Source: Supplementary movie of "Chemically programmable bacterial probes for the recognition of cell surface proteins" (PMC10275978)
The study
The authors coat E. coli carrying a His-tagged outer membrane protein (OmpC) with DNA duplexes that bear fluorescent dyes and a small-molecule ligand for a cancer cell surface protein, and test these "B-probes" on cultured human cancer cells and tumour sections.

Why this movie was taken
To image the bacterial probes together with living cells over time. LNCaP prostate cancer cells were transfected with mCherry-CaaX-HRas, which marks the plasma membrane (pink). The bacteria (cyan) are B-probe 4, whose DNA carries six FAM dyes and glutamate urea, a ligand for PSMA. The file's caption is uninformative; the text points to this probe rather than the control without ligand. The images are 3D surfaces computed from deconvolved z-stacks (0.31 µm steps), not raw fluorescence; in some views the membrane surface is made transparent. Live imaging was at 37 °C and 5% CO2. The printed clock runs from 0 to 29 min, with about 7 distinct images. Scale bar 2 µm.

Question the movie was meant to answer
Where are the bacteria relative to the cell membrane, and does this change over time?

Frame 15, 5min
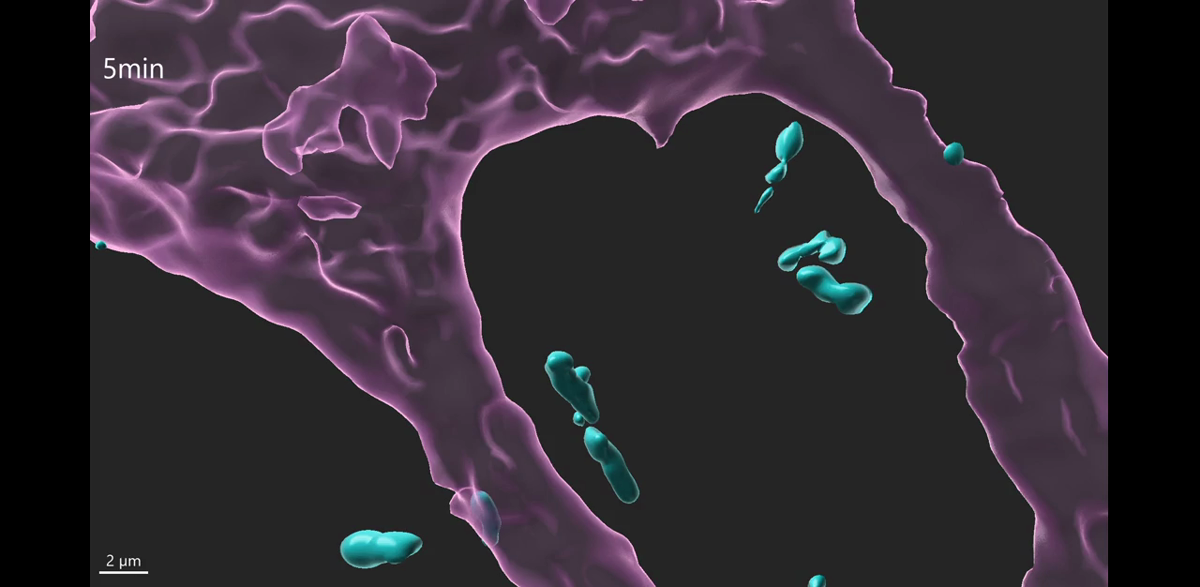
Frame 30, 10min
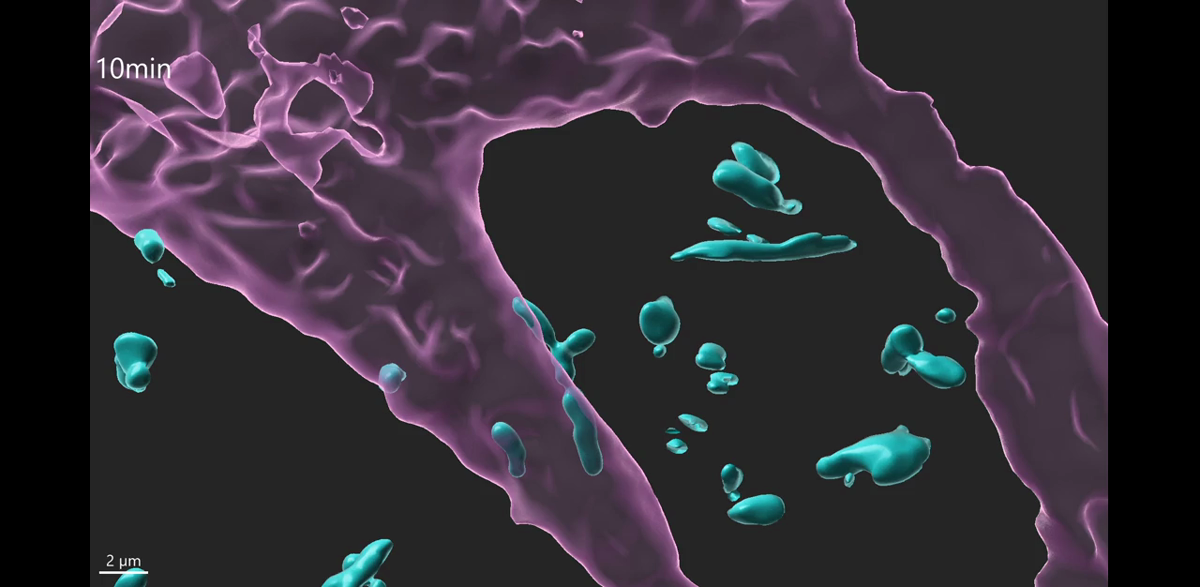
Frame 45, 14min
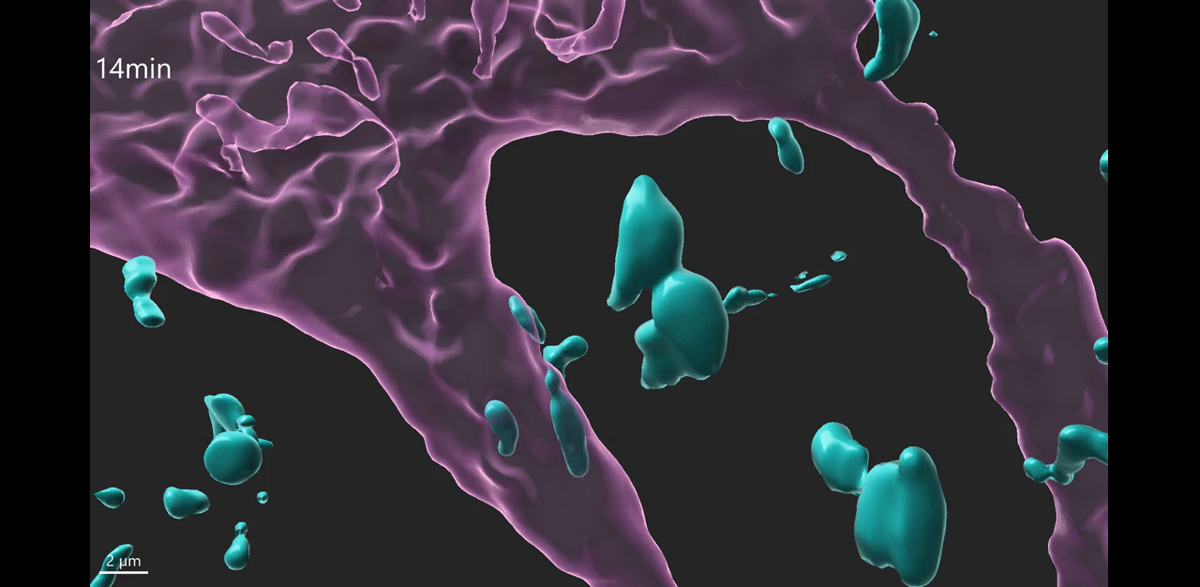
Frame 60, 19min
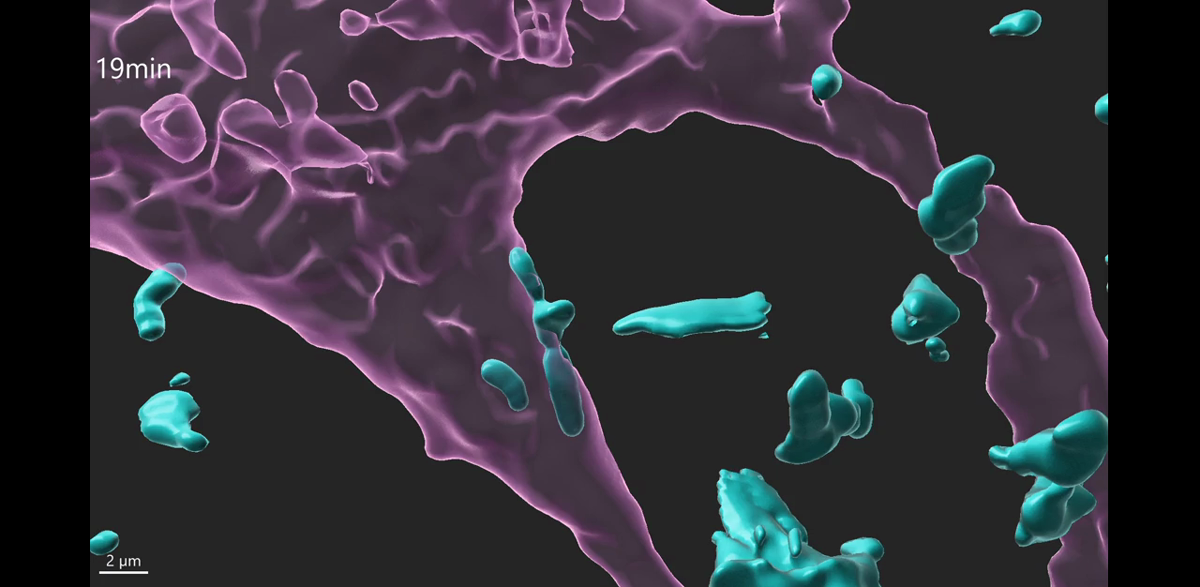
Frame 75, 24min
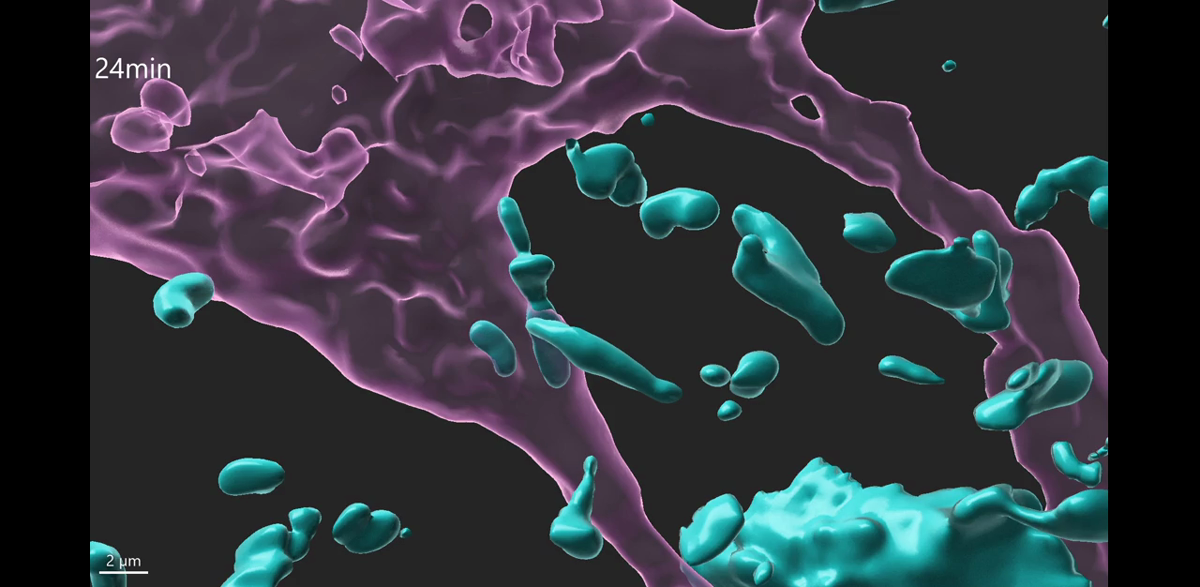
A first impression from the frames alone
The chain goes from nearly stationary to carried cellward once the process reaches it. Seen: the chain shifts only about 0.5 µm from 0 to 5 min in cell-free space. It first overlaps the advancing near process at 10 min, then moves cellward through 29 min, mostly 1.5–2 µm per interval after 14 min. The arch between the two processes keeps nearly the same height in the view, so whole-field drift does not easily explain the motion. Inference: contact couples the bacterium to rearward-moving membrane and cortex, so the cell collects a bacterium that was already settled. Glutamate urea–PSMA bonds are a plausible clutch. Chain identity across 5–10 min is probable rather than certain, and there was a pause at 10–14 min.

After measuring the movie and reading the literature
Cell arm reaches bacteria, then they move together
In one movie of one prostate cancer cell, a chain of coated bacteria is overlapped by a moving arm of the cell and afterwards drifts toward the cell body much as the arm and a second bacterium do, but whether contact starts the motion and what drives it were not tested.

What is missing comes first. There is no movie of bacteria without the ligand, no actin label, and no usable set of untouched settled bacteria: of six free objects at the start, only the chain itself could be matched at 5 min. So neither the effect of contact nor the role of PSMA is tested. Everything here concerns one chain, beside one cell, in one movie of seven images.

What is seen is as follows. The chain lies between two arms of the cell and shifts 0.8 µm in the first interval, a step that may be mostly shared drift, while its gap to the near arm halves from 2.2 to 1.1 µm. At 10 min the arm overlaps it. In that same interval the chain moves 1.9 µm, so the order of contact and motion is unknown. It then nearly stops, and moves 1.8, 2.2 and 1.7 µm toward the body in the last three intervals. The arch and far arm do not follow it then.

The simplest account is a passenger on an arm that is retracting or changing shape. The arm and a companion bacterium were already travelling cellward in 5-10 min. In the last three intervals the chain's steps differ from those of the near arm by 0.82, 0.04 and 0.06 µm, and from the companion's by 0.40, 0.55 and 0.31 µm. Two measurements go against this. In 10-14 min the arm's match moves the other way from the companion, and the chain follows neither. And when the outline of the arm is removed, the membrane inside it agrees with the chain in only one of four intervals. Surface flow and plain reshaping therefore cannot be told apart. Nor is overlap enough: two other objects on the same arm are not found in the next image, and a third long-lived bacterium at the body margin does not share the motion.

The pace, 0.37 µm/min, is slower than published carriage of viruses and beads, which speaks against fast cortical flow but not against slow flow. A thin tether lost in rendering is also possible.

The paper's text, Figs 7 and 8, and Figs S7-S11 treat labelling and engulfment, not carriage. The nearest known behaviour is retracting filopodia that bring Shigella to epithelial cells. What might be new is a broad arm gathering settled bacteria with an artificial ligand, seen once. Faster imaging with membrane and actin labels, comparing ligand-bearing and ligand-free bacteria and inert beads, would decide it.

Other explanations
(a) Clutch to rearward cortical flow through PSMA (about 0.15). For: direction; the probe carries the ligand. Because interior tracking succeeds in only 1 of 4 intervals, slow surface flow over a reshaping process cannot be excluded. Against: 0.37 µm/min is below the 1-5 µm/min cited for flow in protrusions and about 2.8 µm/min for beads (46.6 nm/s). No actin label. 
(b) Chain tethered before 10 min by a thin thread lost to 8-px smoothing and a manual threshold (about 0.12). For: it is the 1 of 6 free objects that persists from 0 to 5 min, and it moves in the same gap as first overlap. Against: a bacterium stuck to the glass would also persist; no thread is drawn. 
(c) A different chain at 10 min (about 0.08). For: 5-10 min is the weakest link and other free objects turn over almost completely. Against: similar place, tilt and side branch. 
(d) Stage drift, view change or surface-rendering change (about 0.10). Good for 0-5 min, poor for 14-29 min. Surfaces were re-thresholded objects, and the outline-dominated matching leans on them. 
(e) Non-specific carriage of anything touching the process: a version of the main explanation, not separable here. Contact alone is not seen to be enough: another object overlapping the same arm at 10 min (392,373) has no match at 14 min, and one touching it at 24 min (579,519) has none at 29 min.

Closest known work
Nearest: PMC5398735 (opened, passages), which states from earlier work that Shigella is captured by filopodia that retract and bring bacteria near the epithelial cell body. Same: bacterium, non-phagocytic cell, retraction. Differs: thin filopodia and a pathogen with its own adhesion. Left as possibly new: a broad process, already moving, and E. coli with an artificial ligand, in one event without controls. 
PMC2518865 (opened): HPV-16 moves cellward on filopodia and retraction fibres at 2.2 µm/min with actin flow; virus, faster, mechanism tested. 
PMC5299216 (opened): poly-lysine beads carried rearward on lamellipodia at 46.6 nm/s; no natural ligand is needed. 
PMC5955597 (opened): Chlamydia filopodial capture, likened to virus surfing or filopodial retraction. 
PMC3791455 (opened): macrophages lift settled E. coli with a lamellipodium; filopodia alone did not move them. Phagocyte, FimH-CD48. 
PMC12849310 (opened): counter-example; beads on detached Dictyostelium do not move although cortical actin flows.

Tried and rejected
Drift as the cause of late motion: rejected for 14-29 min by arch and far-process comparison, not for 0-5 min. Untouched bacteria as a control: failed, too few persist (1/6, 1/5, 0/13, 1/6, 0/5, 2/8 free objects matched per interval, some perhaps by chance). Touching objects matched: 0/1, 0/1, 4/6, 2/6, 2/5, 2/6; the rule misses the chain when pieces merge, so these are persistence counts for segmented pieces, not counts of carried bacteria. A third long-lived object at the outer body margin moves (-7,46)-like by overlap at 10-14 min (unmatched by the centroid rule), then (10,13), (28,-5), (19,12) px: it persists but is not carried with the chain. Far-process objects change too much between images to follow. Interior-only membrane tracking: decisive in 1 of 4 post-overlap intervals. Fast retrograde flow: disfavoured by speed. Searches for PSMA-ligand bacteria on LNCaP or bacterial retrograde transport gave no direct match.

